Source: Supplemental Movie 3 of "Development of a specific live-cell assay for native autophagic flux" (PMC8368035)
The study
The authors use CRISPR/Cas9 to insert the photoconvertible fluorescent protein Dendra2 into the MAP1LC3B gene of human HEK293T cells, so that the cells' own LC3 carries the tag at its N-terminus. LC3 is a component of autophagosome membranes and is itself degraded by autophagy. They use these living cells to measure autophagy and to screen drugs.

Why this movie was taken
It is part of the basic description of the reporter line, one of three movies of these cells (DMSO vehicle, the autophagy inducer Torin1, and this one). The cells were imaged 6 h after treatment with 20 nM bafilomycin-A1, an inhibitor of the lysosomal V-ATPase. Single greyscale panel; brightness shows Dendra2-LC3 fluorescence (the channel is not stated for the movie; probably the unconverted green form). Played at 3x actual speed; frame interval and total duration are not given, and no clock is printed. Scale bar 10 µm.

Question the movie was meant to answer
How is Dendra2-LC3 distributed in living cells treated with bafilomycin-A1, and how does the signal behave over time?

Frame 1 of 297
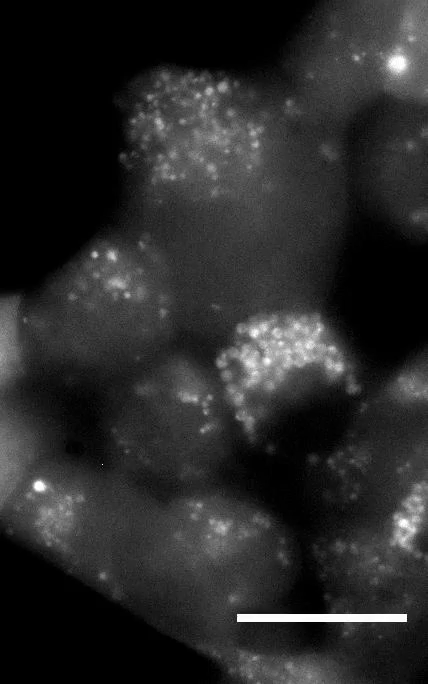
These HEK293T cells carry Dendra2 on their own LC3B, so the signal follows LC3 at its native expression level. LC3 normally exists as a soluble pool in cytosol and nucleus [PMC2843706], and as a form joined to phosphatidylethanolamine on growing autophagosome membranes. Autophagosomes fuse with lysosomes, whose acid hydrolases degrade the cargo and the LC3 trapped on the inner membrane. Bafilomycin-A1 blocks the V-ATPase that acidifies lysosomes, so degradation stalls, and in other studies it also prevents fusion, possibly through the calcium pump SERCA [PMC4428688]. Autophagosomes keep forming, and the movie asks where the undegraded LC3 sits and how it moves.

Six hours into the block, the cells hold many LC3-positive structures over a dim soluble pool. Isolated puncta appear about 0.3–0.6 µm across, the smallest close to the blur limit, consistent with autophagosomes or undegraded autolysosomes, though LC3 alone cannot separate these. The load varies widely: one cell packs rounded vesicles into a crescent, the uppermost clustered cell holds dozens of separate puncta, and neighbours hold only a few. The space inside the crescent is darker than the nuclei and cytoplasm of neighbouring cells, so it is unlikely to be an ordinary nucleus full of soluble LC3. The uneven load may reflect different autophagic rates or reporter levels, or partly the focal plane. A few very bright, larger spots are probably vesicle clusters or LC3 aggregates.

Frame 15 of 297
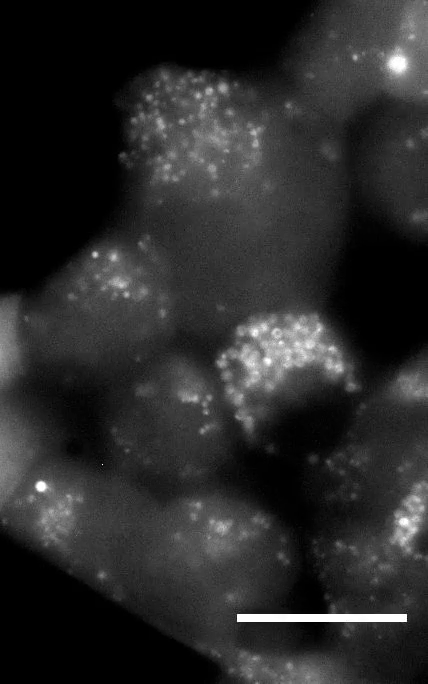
The LC3-positive structures stay largely where they were, each shifting by no more than about its own width. The crescent keeps its outline, and the short row of puncta in the neighbouring cell keeps its arrangement. This suggests most vesicles are crowded, tethered or only jostling locally. Over this short stretch, the stalled pool shows no obvious net gain or loss.

Within the crescent, at least one vesicle of roughly 0.6 µm now resolves as a bright rim around a dimmer centre, where earlier it looked more like a filled spot. That fits LC3 anchored on a vesicle's membrane rather than a solid aggregate, supporting the view that this cell is packed with autophagosomes or undegraded autolysosomes. The rim probably became visible through a small shift in depth, not because LC3 moved to the membrane. Some puncta in the cell to the left dim slightly, which could also be focus, so I would not read it as degradation.

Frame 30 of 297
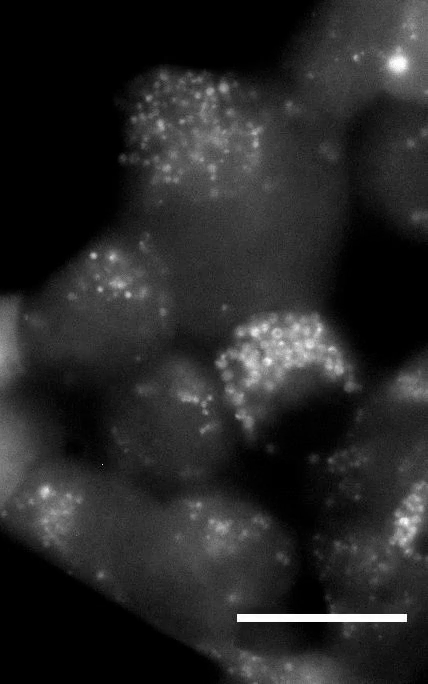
The stalled LC3 pool still mostly jostles in place, but one structure behaves differently. In the lower-left cell, the very bright body beside the vesicle cluster creeps about 0.4 µm toward that cluster and steadily loses brightness, ending as a softer spot at its edge. The comparable bright body in the cell at the upper right stays intense, so bleaching across the field does not explain the loss. Probably the body is moving out of the focal plane as it drifts; dispersal of an LC3-rich aggregate is possible, and lysosomal degradation is less likely with the V-ATPase blocked.

In the cell left of the crescent, a few puncta sharpen almost where they sat, including one that was barely visible before. A vesicle rising into focus would look like this, as would LC3 recruitment to a new autophagosome, but the sharpening of neighbours favours focus. The crescent and its ring-shaped vesicle persist, consistent with undegraded, closely packed organelles.

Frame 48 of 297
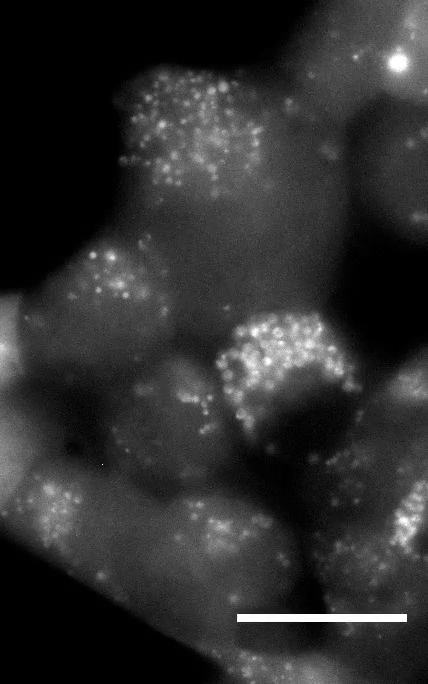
The stalled LC3 pool is still largely held in place. In the uppermost cell, dozens of separate puncta, including a short chain at its outer edge, keep nearly the same arrangement, and the crescent cell stays as tightly packed as before. Loose packing evidently does not mean free movement: even the well-spaced vesicles in the uppermost cell travel little, so crowding alone cannot explain their immobility. Tethering to the cytoskeleton or other organelles is probable, but neither is labelled here.

The exception is again the bright body in the lower-left cell, which keeps fading until it is hard to tell from its neighbouring vesicles. The surrounding cluster persists, and the upper-right body remains intense. This local loss still fits movement out of focus best, though dispersal of an LC3-rich cluster remains possible.

The soluble LC3 haze looks slightly brighter at the end, but it flickers across several cells together, so this is not evidence of LC3 release or synthesis.

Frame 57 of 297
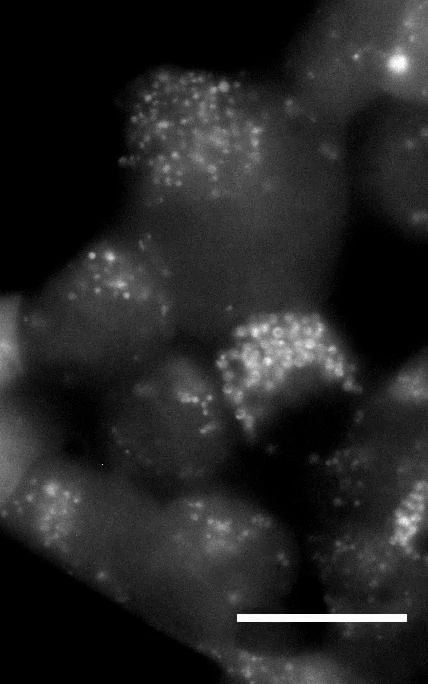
The stalled LC3 pool stays in place, and the only clear rearrangement is at the scale of single vesicles. In the uppermost cell, one of the brightest puncta changes from a compact spot to a softer, sideways-elongated shape, while the puncta around it keep their positions. Probably two touching or stacked vesicles slid slightly apart. Stretching of one organelle or a tilt in depth would look similar, so I would not call it fission. Such contacts would be expected where autophagosomes or autolysosomes pile up undegraded.

The soluble haze, the puncta and the bright upper-right body all dim together, reversing the earlier brightening. That shared change points to illumination rather than LC3 turnover. In the lower-left cell, a compact spot still stands out at the cluster's edge despite this dimming, so the earlier fading has not continued. This slightly favours a focus shift over dispersal, if it is the same body.

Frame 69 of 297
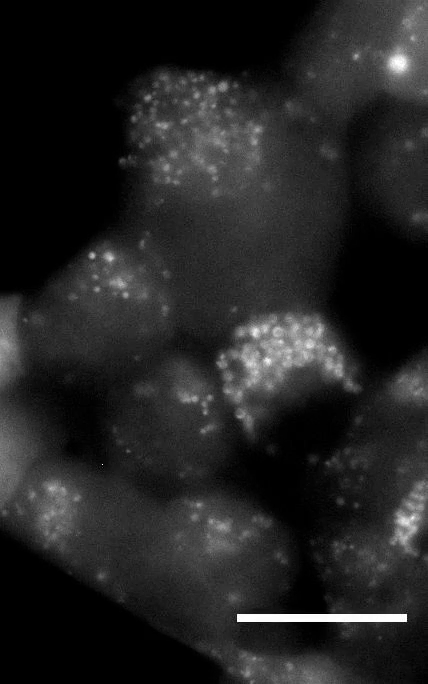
The block keeps the LC3-positive organelles stalled, and most again hold their positions. One solitary punctum, in the sparsely filled region between the uppermost cell and the crescent, creeps about 0.25 µm while the nearby puncta of the neighbouring cell stay put, so this is not stage drift. The step continues a slow advance of about 0.8 µm in nearly the same direction since the movie began. That persistence does not look like random jostling; slow transport along microtubules or drift of the surrounding cytoplasm would both fit, though the frame interval is unknown.

In the uppermost cell, the elongated punctum stretches further, until it is more than twice as long as wide, without visibly separating. That fits two touching vesicles still sliding apart, or one organelle tilting into the plane of view, and does not show a split.

In the lower-left cell, the compact spot softens again while the upper-right body stays bright. Movement in depth remains the likeliest cause, but LC3 dispersal cannot be excluded, and neither shows degradation.

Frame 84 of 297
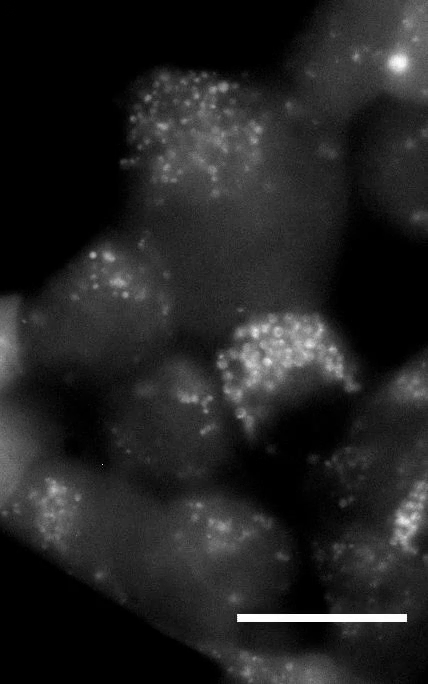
Stalled LC3-positive organelles can still approach one another, even though most of the pool holds its position. In the cell between the crescent and the densely packed cluster at lower right, two well-separated puncta, about 1 µm apart, now lie side by side at roughly half that distance. In the cell to the left and above the crescent, another two puncta below the bright compact one close from about 0.8 to 0.6 µm. This could bring autophagosomes or autolysosomes into contact, but both pairs remain distinguishable, so fusion is not shown, and vesicles at different depths could also appear adjacent.

The solitary punctum above the crescent shifts a further 0.4 µm while the crescent stays put. Its net travel now clearly exceeds jostling, which favours slow transport along microtubules, though cytoplasmic drift remains possible.

In the lower-left cell, individual puncta within the cluster look sharper. This probably reflects a small focus change and suggests that its softer appearance hid separate vesicles. The soluble haze brightens and falls back across cells together, so it gives no evidence of LC3 turnover.

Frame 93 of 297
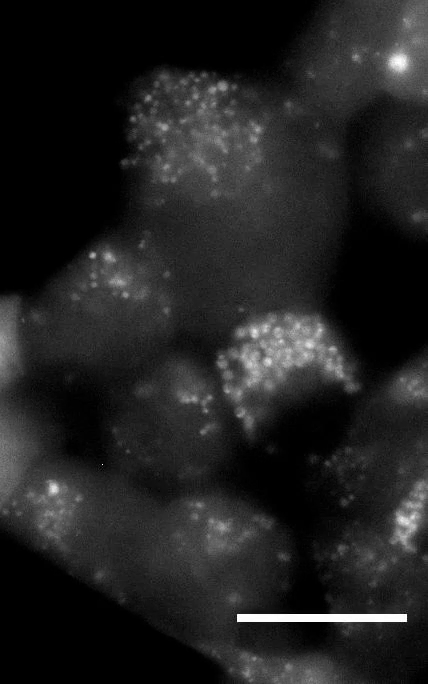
The lower-left cell again shows a very bright LC3-rich body at the upper edge of its vesicle cluster, where the earlier one had faded. It brightens steadily from a spot that barely stood out among its neighbours, while the upper-right body stays about as bright, so field-wide illumination is not the cause. If this is the same body, its return makes dispersal less likely and supports movement in and out of the focal plane. Vesicles bunching together could also produce it. Fresh LC3 lipidation is a weaker explanation, because at only threefold speed-up these few frames probably span seconds.

The rest of the stalled pool holds its arrangement. In the cell beside the crescent, the short row of puncta and the separate pair below it are essentially unchanged, and the solitary punctum above the crescent has paused. That stop fits intermittent movement of a tethered vesicle better than a sustained run along microtubules.

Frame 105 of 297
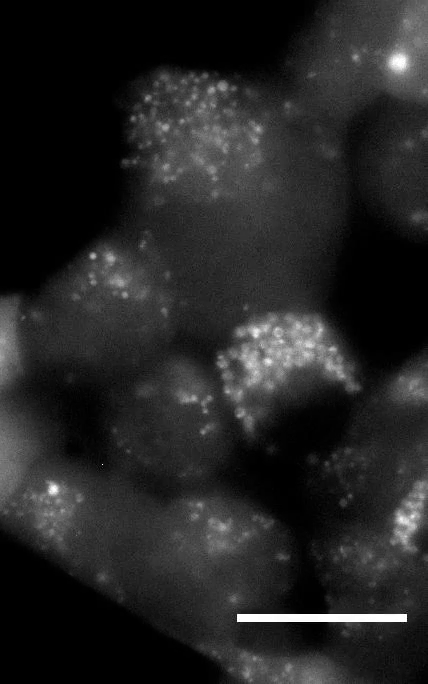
Two stalled vesicles are now drawing into contact. In the cell to the left and above the crescent, the pair below the bright compact punctum closes to about 0.4 µm, mainly because the lower one keeps creeping toward the upper. They touch in outline but remain two spots, so this is an approach and not yet a fusion; overlap at different depths would look the same.

The lower-left cell keeps its very bright LC3-rich body. After brightening earlier, it stays compact and intense above its vesicle cluster, with no new fading. That stability makes progressive dispersal of LC3 less likely, and fits a persistent body that moved back into focus, though vesicle clustering remains possible.

The solitary punctum above the crescent shifts about 0.3 µm while the crescent stays fixed. This renewed movement supports stop-and-go behaviour: probably brief transport or slow drift of a loosely held vesicle, as the motor and tracks are not labelled. The rest of the pool holds its layout, as expected over a stretch too short for measurable LC3 turnover.

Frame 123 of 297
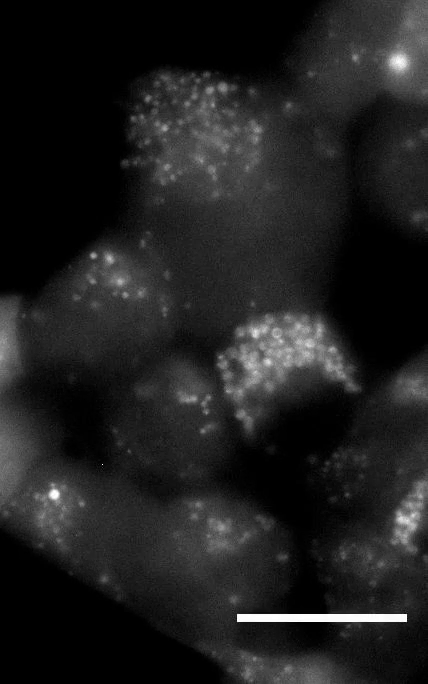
The stalled LC3 pool keeps its overall layout, but a few structures rearrange in ways that could bring vesicles together. In the cell to the left and above the crescent, the approaching pair overlaps: the upper punctum fades against the lower one, which stays compact. In the uppermost cell, the elongated punctum abruptly becomes round and stays so. Fusion of touching vesicles would look like this, but so would one vesicle sliding over or under another, or an organelle tilting upright, and the summed signal cannot decide between them.

The solitary punctum above the crescent advances another 0.5 µm or so while the crescent and its ring-shaped vesicle stay put. Its repeated short advances make slow directed transport, or drift with the surrounding cytoplasm, more likely than purely random jostling.

In the lower-left cell, the bright LC3-rich body shifts about 0.3 µm toward the vesicle cluster and looks rounder and better defined, without fading. Sideways movement therefore need not cost it signal, which fits the earlier loss being a change in depth. Its persistence again argues against dispersal, and no degradation is evident.

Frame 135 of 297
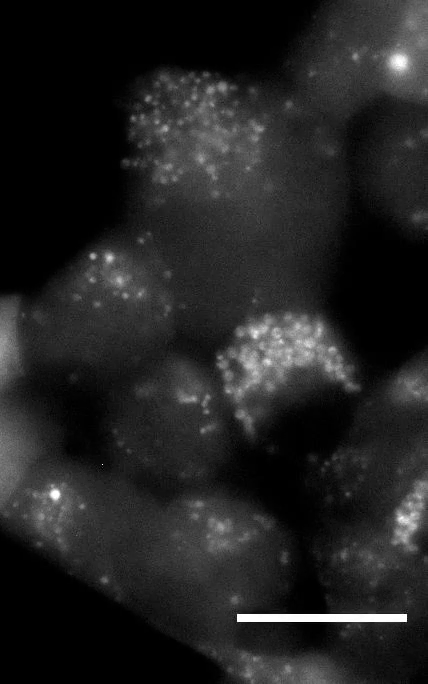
Where two puncta had been converging in the cell to the left and above the crescent, only one now remains visible. Both persisted as separate spots until they overlapped, so this is a candidate fusion between LC3-positive vesicles. It is not proof: one may lie behind the other or have left the focal plane, and bafilomycin-A1 does not rule out contact between autophagosomes themselves.

The solitary punctum above the crescent moves about 0.2 µm, away from the crescent, which holds its outline. It is no longer quite solitary, because a fainter punctum becomes visible about 0.7 µm beyond it, in the direction of its travel. An existing vesicle rising into focus is the likeliest source.

At the edge of the cell to the left, two faint neighbouring puncta change their angle to each other, mostly because one slips by less than 0.2 µm. In the cell near the scale bar, a peripheral punctum becomes more upright in shape. Both fit organelles, or touching pairs, pivoting on loose tethers, although tilt in depth would look similar. The bright lower-left body stays compact and intense, so its LC3 is still not visibly dispersing.

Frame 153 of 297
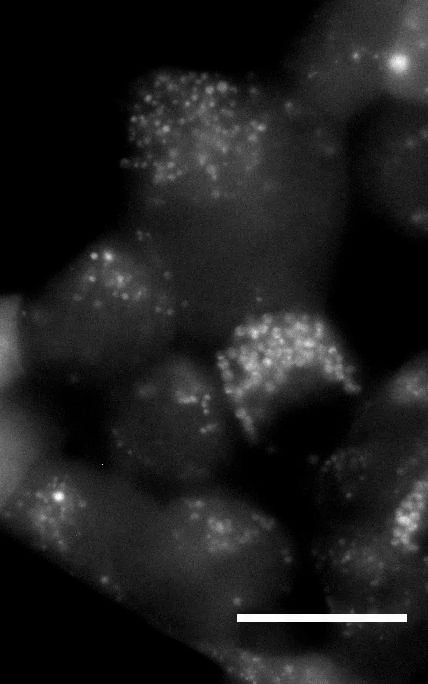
The single punctum left where two had converged, in the cell to the left and above the crescent, grows brighter relative to its surroundings while its steady bright neighbour does not. It ends with roughly the contrast the two separate spots had together. That is what merging would produce, but exact stacking, or the remaining vesicle coming into better focus, would also do it.

Elsewhere the stalled pool holds its layout, with pairs rearranging locally. At the upper edge of the same cell, one of the two faint neighbouring puncta slips about 0.3 µm early on, and the pair turns from slanted to nearly level. Deeper along that cell's edge, toward the crescent, two nearly overlapping puncta now sit side by side, roughly 0.7 µm apart. Loosely tethered organelles pivoting around each other would explain both; separation in depth is an alternative, and fission is not shown.

The lower-left body shifts another 0.2–0.3 µm and ends slightly dimmer, but stays compact. The solitary punctum above the crescent moves about 0.3 µm, mostly sideways, and its faint companion persists. The haze and vesicles brighten then dim together, so this again says nothing about LC3 turnover.

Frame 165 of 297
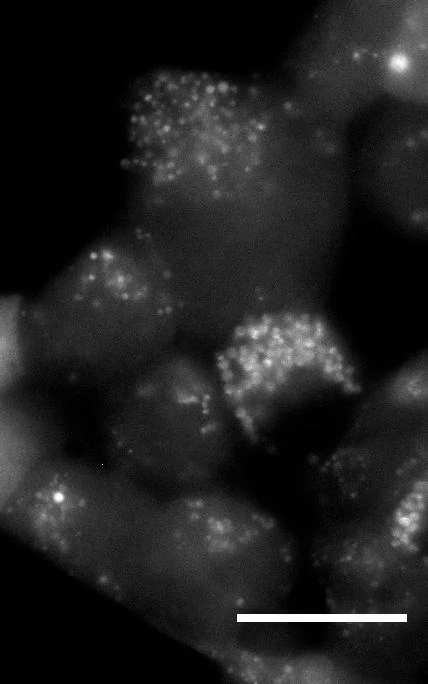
The undegraded LC3-positive organelles remain held in place, with only a few small local rearrangements. The crescent keeps its packing and outline, as does the dense cluster in the lower-right cell. The short row of puncta in the cell beside the crescent also persists, so this steady-state load is neither clearing nor visibly spreading.

In the cell to the left and above the crescent, one of the two brightest puncta gradually loses its compact shape and ends as a dimmer, slightly divided spot, while its partner stays put. Two overlapping vesicles sliding apart, or a shift in depth, would explain this better than LC3 loss; fission is not shown. The punctum below, left after the earlier convergence, stays single and bright.

The solitary punctum above the crescent moves little more than 0.1 µm and stays compact. Its fainter companion strengthens slightly, and the two now lie about half a micrometre apart, another slow approach between loosely held vesicles. The lower-left body stays compact and bright, so its slight dimming earlier did not begin a lasting loss.

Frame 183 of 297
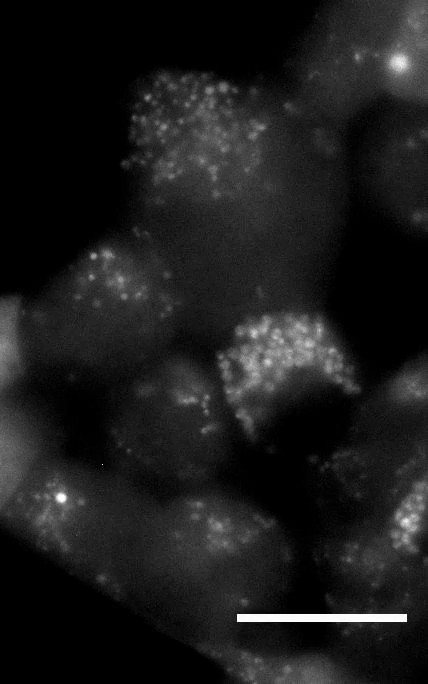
The two small vesicles above the crescent close on each other. The once solitary punctum moves about 0.2 µm toward its fainter companion, and the pair, now about 0.4 µm apart or less, blurs into one upright smear. The lower punctum loses brightness while the companion holds its own, so this is mostly two vesicles overlapping, probably with a change in depth, rather than LC3 loss.

The rest of the stalled pool holds its arrangement, with a few organelles at the cell margins shifting by less than their own width. In the cell to the left and above the crescent, the faint pair at the upper edge spreads slightly and tilts. The two puncta near the side facing the crescent, side by side before, now sit closer and more upright. Both changes fit vesicles pivoting on loose tethers, though movement in depth could look similar, and fusion is not shown.

The bright partner that had lost its compact shape in that cell stays softened and slightly divided without dimming further, so its change was not the start of progressive LC3 loss. The lower-left body shifts only 0.1–0.2 µm and remains compact. Haze and vesicles brighten and then dim together across cells, so the drop does not indicate LC3 degradation.

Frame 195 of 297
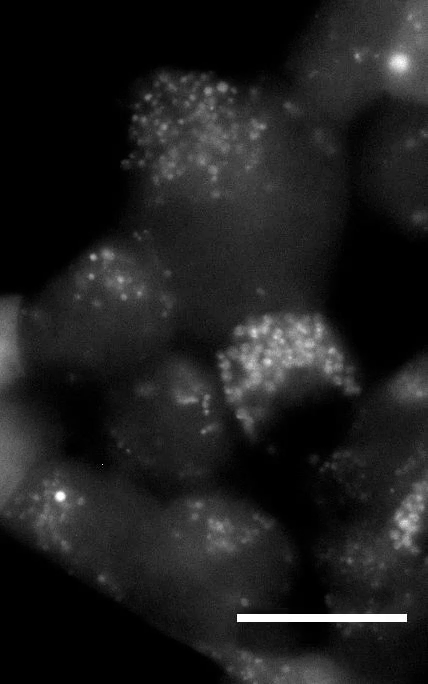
The two small vesicles above the crescent come together into a single compact spot, no longer resolvable as two. They may have docked, fused or simply overlapped, since a spot this small cannot separate these. The more distinct outline shows that the preceding blur was not LC3 loss.

Beside the dense vesicle cluster of the lower-right cell, one small, faint punctum emerges early in the interval and persists in nearly the same spot while the cluster keeps its packing. An existing vesicle drifting into focus is the likeliest explanation. LC3 recruitment to a new autophagosome is possible, because bafilomycin-A1 does not block their formation, but a recruiting membrane would usually be expected to brighten over minutes, and here the spot shows no clear growth after appearing.

At the upper edge of the cell to the left, the faint pair draws slightly closer and turns more level, reversing its earlier spread. This reversal fits tethered jostling better than fission. The lower-left body moves about 0.1 µm and stays bright and compact.

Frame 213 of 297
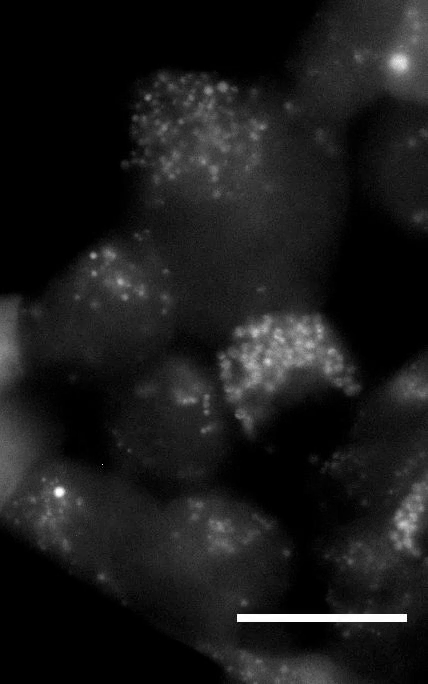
Individual LC3-positive organelles keep shifting within a stalled pool that neither clears nor visibly spreads. In the lower-left cell, the bright body moves about 0.2 µm away from its vesicle cluster, reversing its earlier approach. That reversal fits a loosely tethered organelle or aggregate better than steady transport into the cluster, and its compact brightness again argues against dispersal.

In the cell to the left and above the crescent, the punctum just below the bright compact one moves about 0.2 µm, mainly toward that stationary neighbour, without clear loss of contrast. It has crept in much the same direction for many frames, so it is a second slowly travelling vesicle in a population that mostly stays put. At the right margin of the cell above the scale bar, a faint punctum becomes visible and stays. A punctum was seen at this margin earlier and had faded, so an organelle returning to focus is more likely than new LC3 recruitment.

The joined spot above the crescent scarcely moves and lies slightly elongated sideways. Haze and vesicles brighten, then dim abruptly together, too fast and widespread for LC3 degradation.

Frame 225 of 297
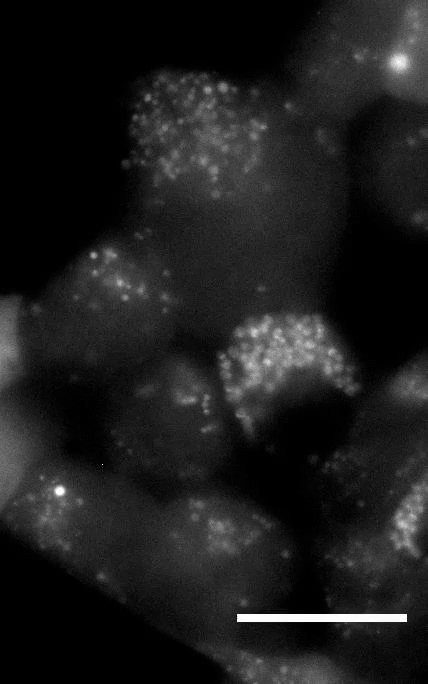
The undegraded LC3-positive organelles remain stalled, and the only rearrangement I would trust is very local. In the cell beside the crescent, the vesicle row bends slightly, and the pair below it becomes a little longer early on, by less than 0.2 µm, then keeps that shape. Neighbouring vesicles sliding against one another on loose tethers is the likeliest cause, though a tilt in depth would look similar and nothing shows fission.

The crescent keeps its packing, including the tapering tail with its rim-bright vesicle, so these crowded organelles are neither dispersing nor visibly fusing. The solitary punctum above it has essentially paused again, in line with intermittent movement. The lower-left body moves only about 0.1 µm and stays compact and bright. No punctum is clearly gained or lost, which fits blocked degradation but cannot demonstrate it over so short a stretch, when an unblocked cell might also change little.

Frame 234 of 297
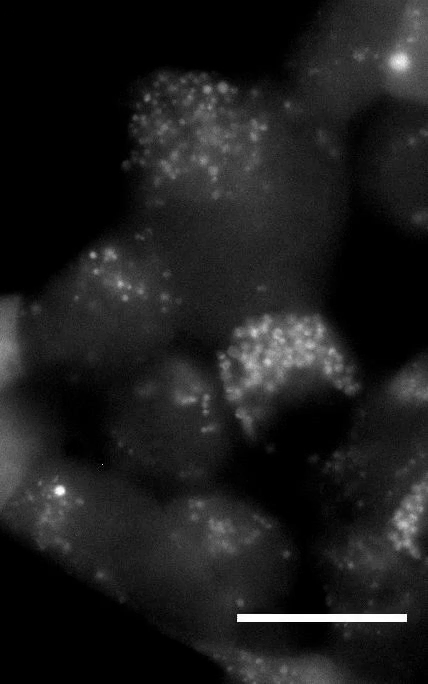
The undegraded LC3-positive organelles remain stalled, but one small punctum at the lower margin of the cell above the scale bar creeps steadily in one direction. It covers only about 0.2 µm while a punctum at that cell's right margin stays put, so neither stage drift nor movement of the whole cell explains it. The vesicle is probably loosely held and drifting or being weakly transported, much as the solitary punctum above the crescent did earlier. That solitary punctum is now almost stationary and slightly softer.

In the uppermost cell, the vesicles keep their arrangement, including the two brightest ones side by side at its outer edge, which neither separate nor merge. Close neighbours can therefore persist as distinct organelles, with no visible fusion. The crescent and lower-left body also hold their form. Haze and vesicles brighten and then dim together across cells, so this again gives no evidence of LC3 turnover.

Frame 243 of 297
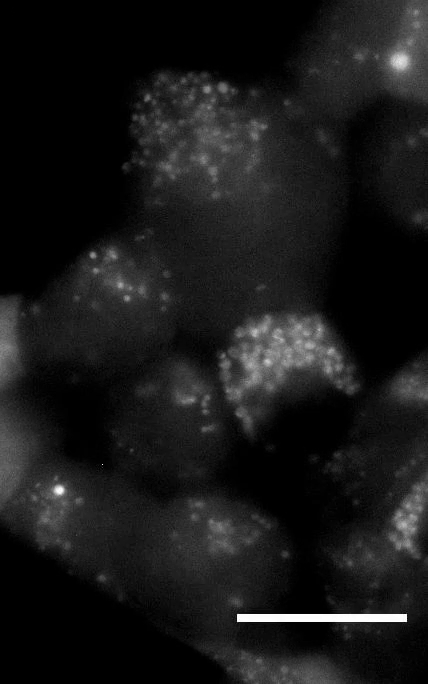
The undegraded LC3-positive organelles stay stalled as a population, and the loosely held punctum at the lower margin of the cell above the scale bar keeps creeping. It covers about another 0.2–0.3 µm and ends broader and softer, while the punctum at that cell's right margin barely moves. This again points to local drift or weak transport, probably now with some movement in depth, rather than loss of LC3. The solitary punctum above the crescent stays almost stationary.

In the cell to the left and above the crescent, the softened bright partner now resolves more clearly into several touching spots while its compact neighbour is unchanged. This supports the earlier reading of a knot of overlapping vesicles that are loosening or tilting, though a small focus change could reveal the same substructure, and fission is not shown. The crescent and the lower-left body persist, with no clear degradation or fusion.

